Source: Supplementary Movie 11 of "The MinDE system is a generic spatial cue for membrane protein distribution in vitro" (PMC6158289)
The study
The authors put purified E. coli MinD and MinE on flat supported lipid bilayers with ATP, where the two proteins self-organize, and examine other membrane-attached molecules in the same assay. There are no cells in the sample.

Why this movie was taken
Earlier work proposed that MinD acts in chromosome segregation by binding DNA. As a simple model of a DNA-membrane tether, the authors used a 30 bp double-stranded fragment of the minB P1 promoter, a sequence reported to bind MinD, with a fluorescent label at one end and a cholesterol (TEG-cholesterol) membrane anchor at the other. The matching figure lists 1 µM MinD (30% EGFP-MinD), 1 µM MinE and 10 nM DNA. Left panel, green: EGFP-MinD. Right panel, blue: the P1 DNA, same field. Confocal imaging at the membrane; by the methods, samples were incubated for more than 1 h before imaging. The printed clock runs from 0 to 3584 s, about 11 s per distinct frame (estimated). Scale bars 50 µm.

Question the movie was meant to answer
How is the membrane-anchored DNA distributed over time, and how does this relate, if at all, to the MinD signal?

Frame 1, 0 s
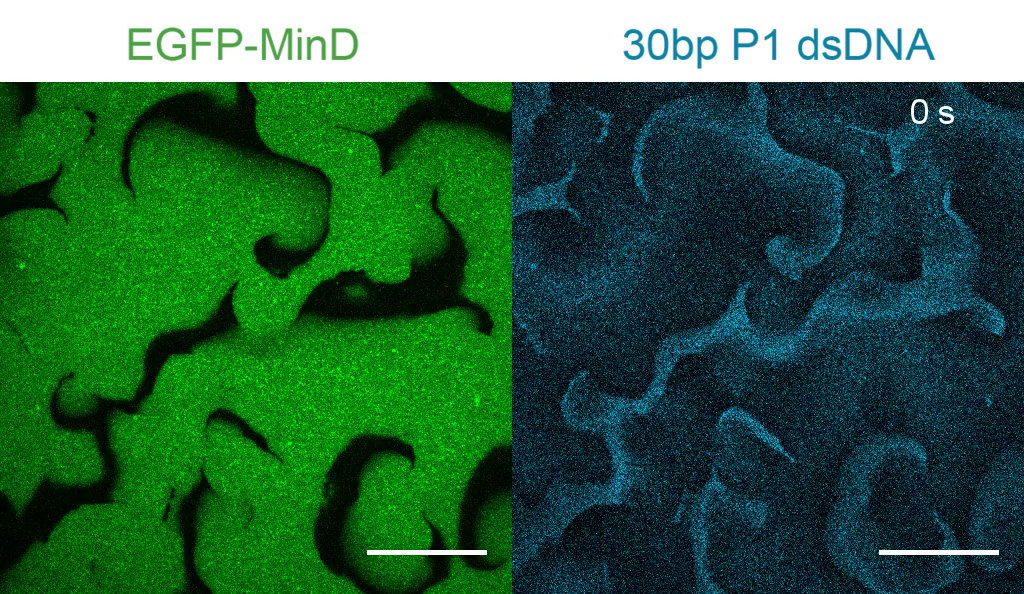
MinD is a membrane-switching ATPase: with ATP it dimerizes and holds onto lipid through an amphipathic helix, recruiting more MinD and also MinE, which triggers hydrolysis and release. In other work, this cycle of attachment, detachment and ADP-to-ATP exchange in solution produces travelling waves on flat bilayers. The P1 DNA needs no MinD to stay on the membrane, because its cholesterol anchor holds it there while leaving it free to diffuse laterally. The test is therefore whether MinD gathers this DNA, as a DNA-binding tether should, ignores it, or displaces it.

The proteins are already patterned, as expected after more than an hour of incubation. MinD covers most of the bilayer, interrupted by curved and hooked MinD-poor gaps. Many gaps have one abrupt edge and one graded edge; by analogy with known Min waves, the graded side is probably where MinD is re-attaching and the abrupt side a MinE-driven rear, though one frame cannot give direction.

The DNA is enriched in these gaps and depleted, but not absent, under dense MinD. It also remains high beside the central lobe, where MinD is present but sparse. This is the opposite of co-recruitment and suggests exclusion, perhaps by crowding, but a single frame cannot establish that the DNA moves with the MinD pattern.

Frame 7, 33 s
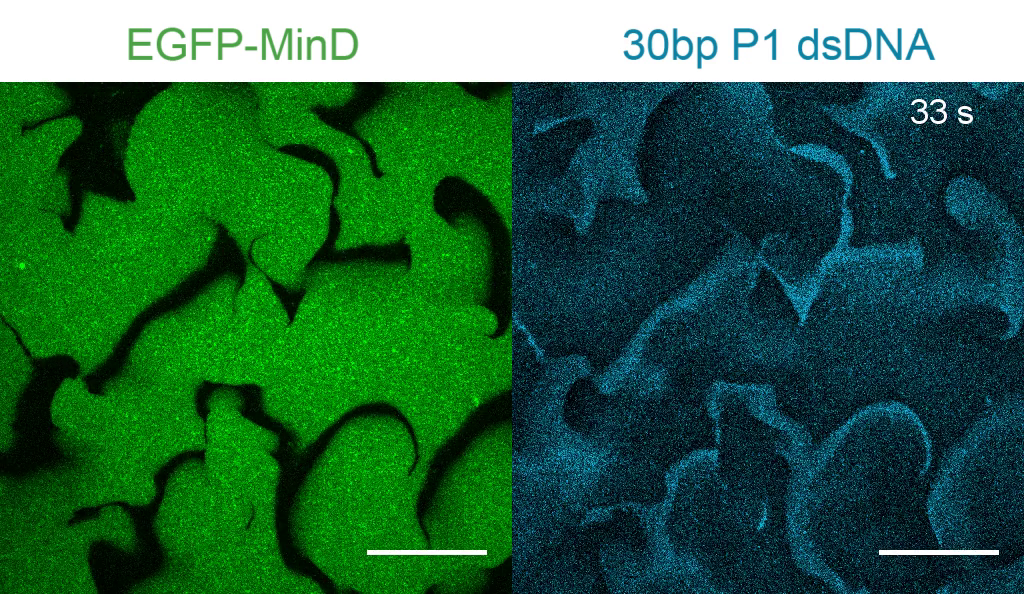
The Min pattern is now clearly a set of travelling waves, and the DNA distribution travels with them. MinD re-attaches across the graded side of each gap while the abrupt opposite edge sheds it: below the central gap, the graded front has advanced about 20 µm in 33 s, faster than the far edge receded, so the gap narrowed. The large lower arc expanded outward at roughly 0.4 µm/s. This supports the earlier guess about direction. Meanwhile the small neighbouring gap widened into fresh MinD loss and merged with that arc, probably where MinE-driven release caught up with aged MinD cover.

DNA fades where MinD has refilled the old central gap and brightens in the newly opened ones, so its enrichment is not a fixed membrane feature. Lateral diffusion of anchored DNA, pushed aside by dense MinD, could plausibly keep pace, although exchange with solution or a MinD effect on dye brightness is not ruled out. Strong P1 binding that gathers DNA under MinD looks unlikely here.

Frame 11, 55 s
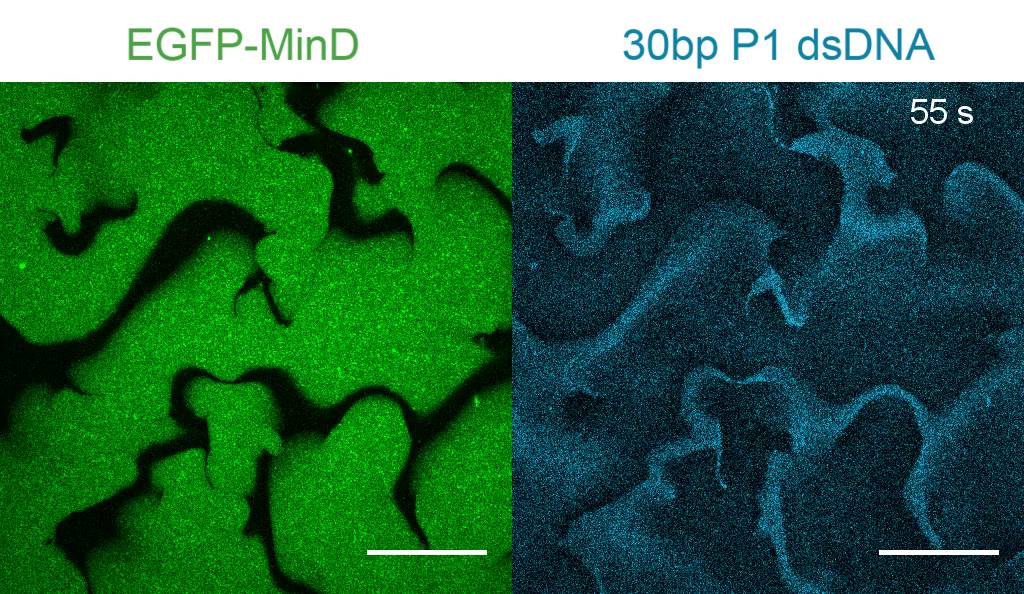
MinD release here is not always smooth edge erosion: along the central diagonal gap, the MinD-covered membrane ahead emptied as a ragged, speckled patch by 44 s and was a clean, smooth gap by 55 s. Probably MinE-stimulated hydrolysis passed a threshold across that patch almost together. MinD re-formed behind, so the gap shifted roughly 20 µm in 22 s. Elsewhere, the strip of MinD between two upper gaps disappeared, merging them, while MinD refilled the large gap beside them down to two hooked remnants.

The DNA follows with a delay. It was still dim in the freshly emptied patch at 44 s, and at 55 s it remains strongest toward the gap's refilling side. It is already bright across the merged gap, whose lost strip had DNA-rich membrane on both sides. That pattern favours anchored DNA diffusing in from neighbouring membrane, and weakens the idea that MinD merely dims the dye, which should reverse at once. Exchange with solution remains possible.

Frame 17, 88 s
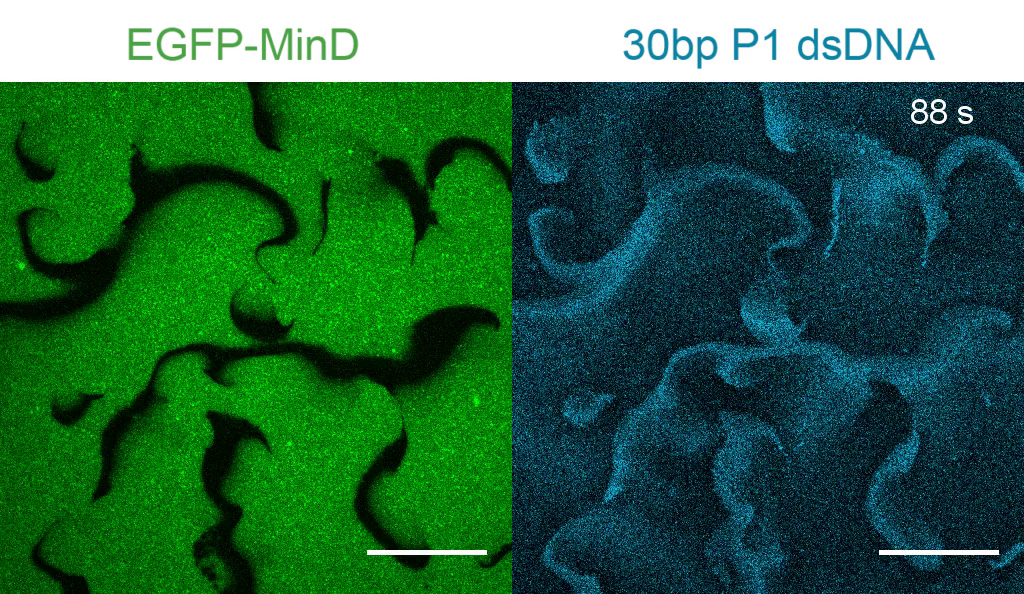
MinD-shedding edges are consuming MinD domains from both sides, while re-attachment closes gaps behind them. In the lower field, a finger of MinD between two gaps was cut off at its base, shrank to an island by 77 s and had gone by 88 s, leaving one merged gap. MinD had meanwhile refilled part of the membrane above it, separating it from the long band. MinE-driven release probably reached the finger from both flanks. The central arc kept moving outward, at about 0.5 µm/s.

The upper gap is most informative about the DNA. MinD returned there as a sparse haze from 77 s, leaving a sliver and a dark arm by 88 s, yet DNA remains bright across the hazy area; the central cup behaves likewise. DNA displacement therefore seems to require dense MinD or some time, which fits crowding of laterally mobile DNA. Brightness does not simply mirror local MinD loss, further weakening dye dimming. Weak DNA–MinD binding is not excluded.

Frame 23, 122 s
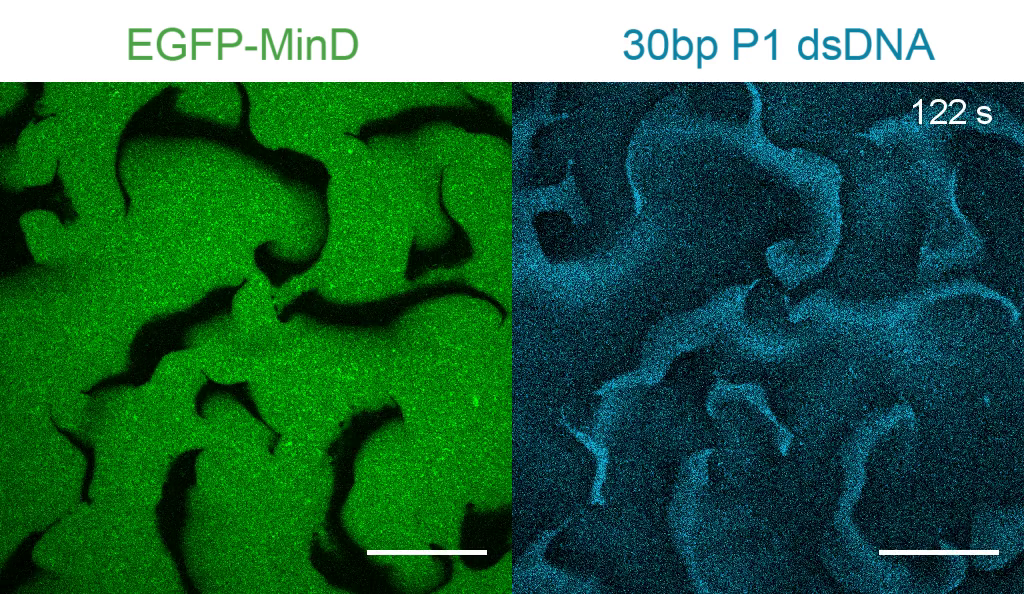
Release and re-attachment are now reconnecting the waves. The MinD strip between the central cup and the long band had gone by 99 s, joining the two gaps. MinD re-attaching inside the cup then advanced at roughly 0.6 µm/s and bridged the band by 110 s, leaving two separate gaps that still persist. Above, the sliver merged with the expanding arc as the MinD between them was lost, and MinD is now refilling behind it. Probably the retreating rear removed aged, MinE-rich cover, while fresh ATP-bound MinD from solution occupied the recovered membrane.

The bridge gives the clearest evidence of lag. The older MinD lobe is DNA-poor, but DNA remains as a bright arc just below it, where MinD has recently closed the band. DNA is therefore cleared after MinD returns, not at first contact, which fits gradual exclusion of laterally mobile DNA as MinD cover densifies. The lag could also partly reflect slow diffusion, and these frames cannot separate the two.

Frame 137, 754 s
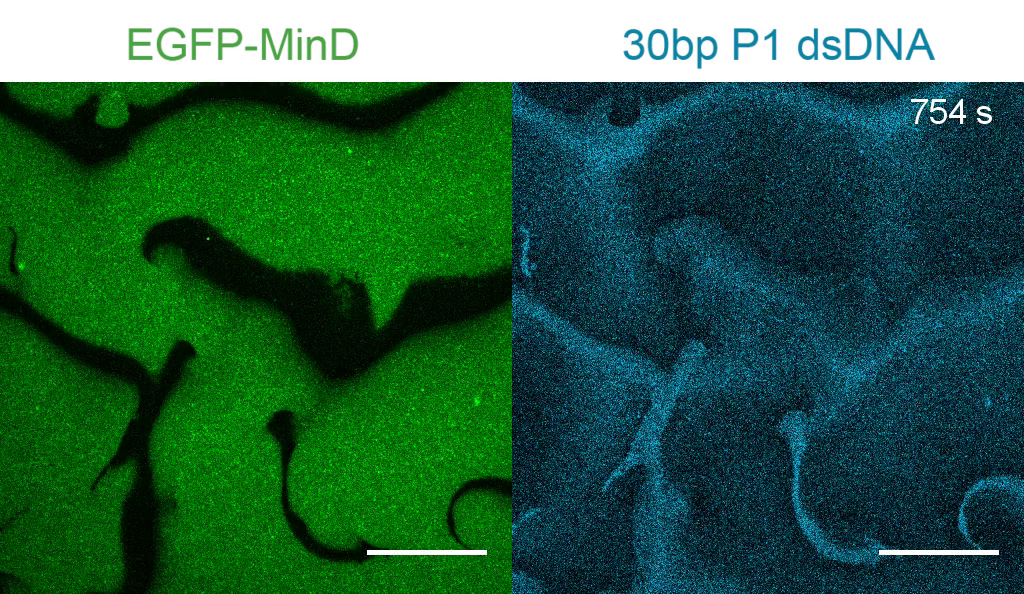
Over these ten minutes the Min pattern has coarsened: the many short, hooked MinD-poor gaps have given way to fewer, longer and smoother ones separating broader MinD domains. Probably free wave ends met and annihilated. The cycle itself persists, with recent waves still moving at about 0.5–0.6 µm/s. Patchwise release also continues: the wide central gap opened within the last 45 s inside a MinD domain and joined neighbouring gaps, and a speckled MinD remnant is still detaching there.

The DNA remains anticorrelated with MinD after several cycles, so the exclusion is sustained. Its signal is only diffuse in that freshly emptied central area, yet strong in the narrow lower gaps, consistent with DNA still diffusing in. DNA also persists as faint stripes under refilled MinD behind the two cusps of the upper wave. Converging MinD fronts probably sweep anchored DNA into these seams, which favours lateral transport over exchange with solution and further weakens dye dimming.

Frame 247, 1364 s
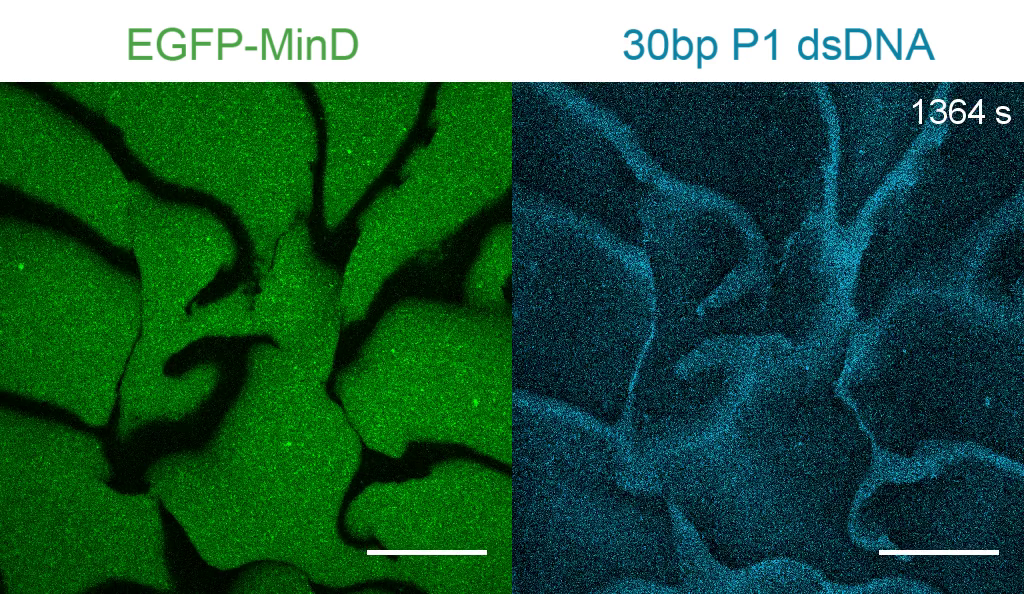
The Min cycle is still running after more than 20 minutes, so ATP is evidently not yet limiting. MinD-poor gaps now form a branched network that returned to a similar arrangement after about 120 s, giving an approximate local period. Some hooked free ends are back, but there are only about a dozen in the field against nearly 30 in the first two minutes, so the coarsening seen by 754 s has paused or slightly reversed rather than been undone. Two gaps fused near the centre at 1331 s; MinD then refilled their junction, separating a V-shaped gap above from a curved gap below. Probably each gap is followed by young MinD that cannot be released again immediately.

DNA is still enriched where MinD is sparse, including hairline seams between MinD domains. It remains bright at the refilled junction at 1364 s, though dim in the broad, recently emptied area to its right. An earlier V-shaped gap likewise left a DNA stripe beneath MinD that faded over tens of seconds. This again fits lateral exclusion, with slow redistribution of DNA, rather than MinD-mediated recruitment.

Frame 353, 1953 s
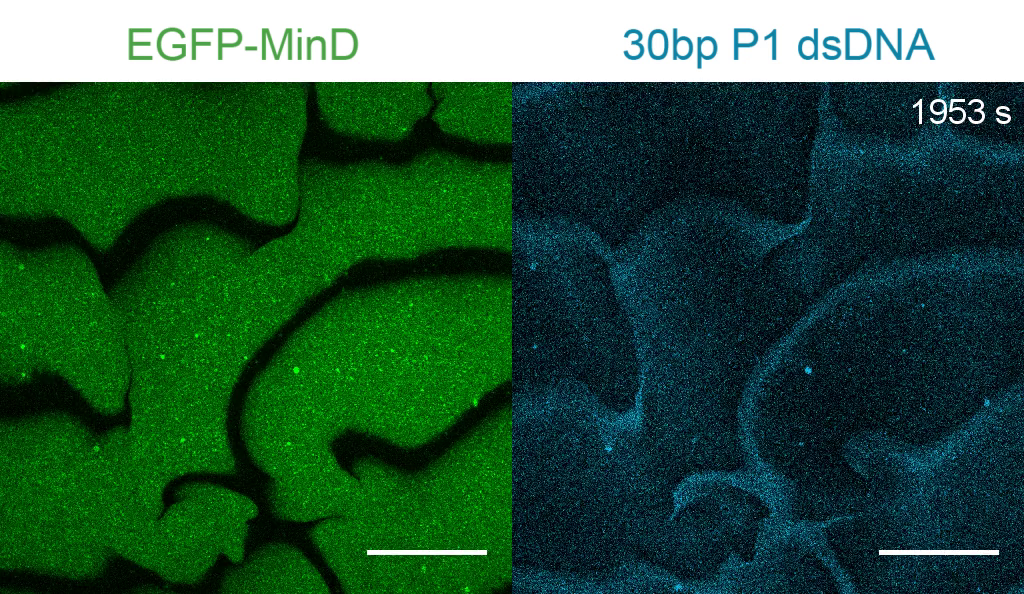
The Min cycle has organised into a spiral-like wave source in the lower right. A curved MinD-poor gap there expands up and left at about 0.4–0.6 µm/s, shedding MinD along its sharp outer edge and refilling along its graded inner side. Its free end curled inward until 1886 s. By 1908 s the arc's lower end met a neighbouring gap, and a new hook emerged inside, restoring nearly the 1831 s layout after 122 s. That strengthens the earlier 120 s period estimate and suggests little change in ATP-driven cycling. Newly re-attached MinD probably cannot release at once, which sets the spacing between waves.

The DNA still travels outward with the arc, and the source has now left a net imprint. Averaged over whole cycles, DNA in the membrane inside the arc has fallen to about 0.75–0.8 of the field mean, from parity around 1340 s, while the membrane below and left of it holds 15–20% more than the mean. Repeated outward waves have probably carried anchored DNA away from the source, which local dye dimming would not easily explain. Overall DNA signal is also dimmer than at 1364 s, perhaps from bleaching.

Several stationary puncta carry both labels and have brightened in MinD since about 1650 s. They lose MinD as each gap passes and regain it afterwards, so they are probably membrane-rich deposits rather than inert aggregates. They do not show recruitment of DNA by the wave.

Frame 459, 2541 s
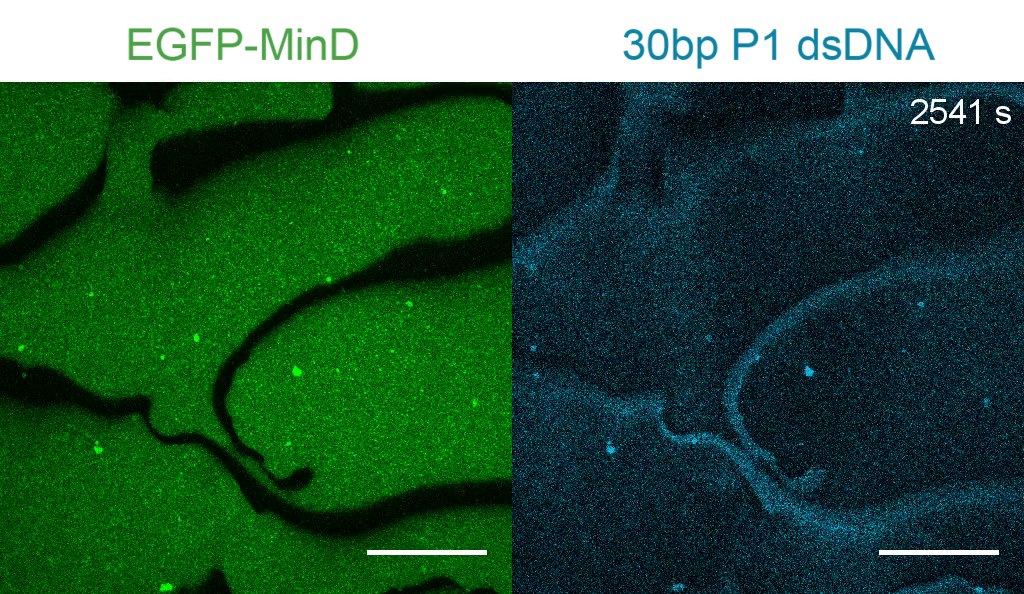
The Min cycle is still ATP-driven after another ten minutes. The lower-right spiral source persists, its upper arm moving at roughly 0.6 µm/s, and the layout comes roughly back after about 122 s, although the joins between gaps differ. The source seems to renew itself at its core. MinD almost refilled the old hook tip by 2485 s, leaving a faint remnant; MinD loss then widened that spot, and by 2541 s it had joined the new arm's free end as a hook. Residual MinE there probably favours renewed release.

DNA exclusion is sustained, but the signal is weaker still, perhaps from bleaching. Through this interval the membrane inside the spiral stayed poor in DNA, at about 0.75–0.85 of the field mean over whole cycles, while the membrane below and left of it held about 30% more than the mean. A gradient outlasting individual gaps points to net outward transport of anchored DNA. DNA is clear in the narrow gaps near the core, yet dim in the broad upper gap, where an enclosed MinD lobe detached only after 2508 s. It also lingers under MinD that has just refilled the neighbouring upper junction. Both lags favour slow lateral redistribution over MinD-driven recruitment.

The largest stationary punctum has grown: since about 2250 s its DNA has roughly doubled while the surrounding DNA dimmed. Its MinD still falls sharply as gaps pass while its DNA stays, so this deposit holds DNA independently of the MinD cycle.

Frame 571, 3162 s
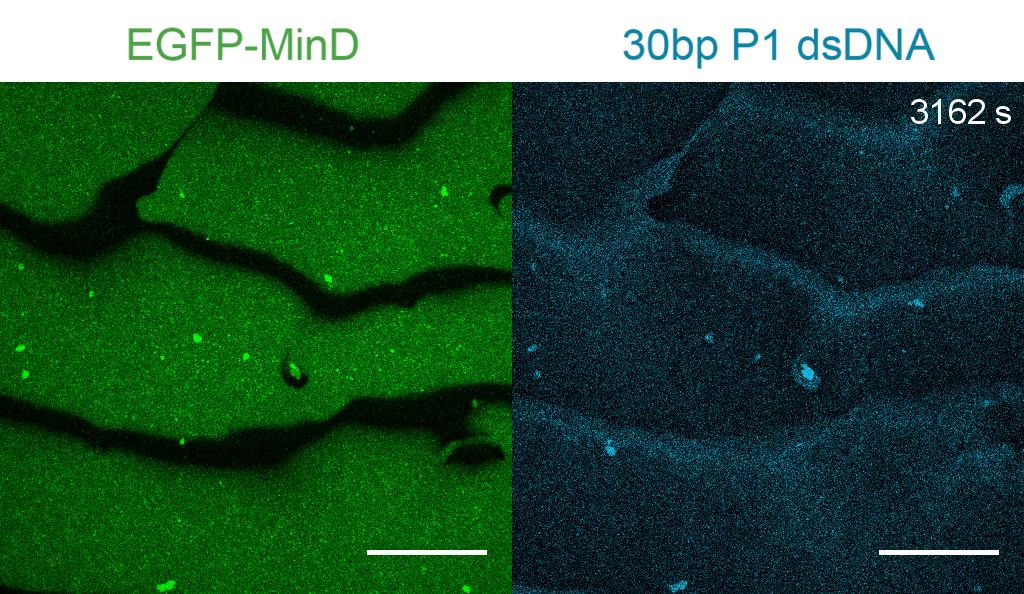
The Min cycle has reorganised around the same chemistry. The lower-right spiral source is no longer apparent, and longer MinD-poor bands now sweep mostly upward, shedding MinD at sharp upper edges and refilling along graded lower ones. They mostly move at about 0.6 µm/s, with slower stretches near 0.4 µm/s, and lie mostly 50–85 µm apart. The layout again nearly returns after 122 s, so ATP supply and nucleotide cycling have probably changed little.

The large immobile deposit is not just a bystander. A passing gap snagged there from 3107 s, stretched into a kink by 3129 s, then pinched off by 3151 s, leaving a MinD-poor crescent beside it; a similar crescent was present one cycle earlier. The deposit probably disturbs local MinD binding or release.

The DNA still follows the gaps, even forming a halo around the deposit that includes the crescent. In the lower right, it marked fine new slits at 3118 s while the broad, freshly emptied patch stayed dim, again favouring lateral redistribution over MinD-driven recruitment. With the spiral gone, the membrane it had emptied of DNA is back at or above the field mean, so that net depletion was reversible and belonged to the wave geometry.

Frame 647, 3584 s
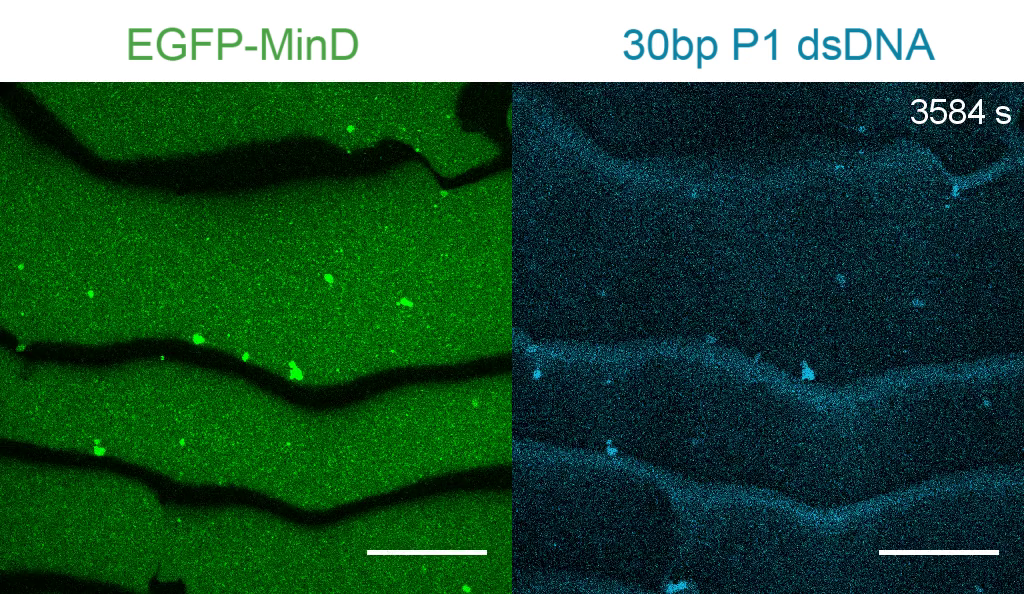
The Min cycle ends the hour still running: smoother MinD-poor bands sweep upward, with few free ends left in the field, and one again reaches the large deposit after about 122 s. Waves are not uniform, though. One band advanced at about 0.7 µm/s while its follower moved at 0.5 µm/s, perhaps because the MinD ahead of each had different times to mature. No crescent pinched off at the deposit this time; the lagging MinD-poor edge refilled smoothly by 3506 s.

The stationary puncta are now brighter and more numerous. MinD on the bright ones drops to less than half as a gap passes and recovers afterward, while their DNA persists or brightens. They probably collect membrane and DNA while MinD cycles on them as on the flat bilayer.

At lower left, MinD closed a joint between gaps, but DNA remains beneath the new cover beside a DNA-poor older lobe. Through about 30 cycles, anchored DNA has been repeatedly displaced by dense MinD, favouring lateral exclusion. Net recruitment is not seen, though weak P1 binding cannot be ruled out.

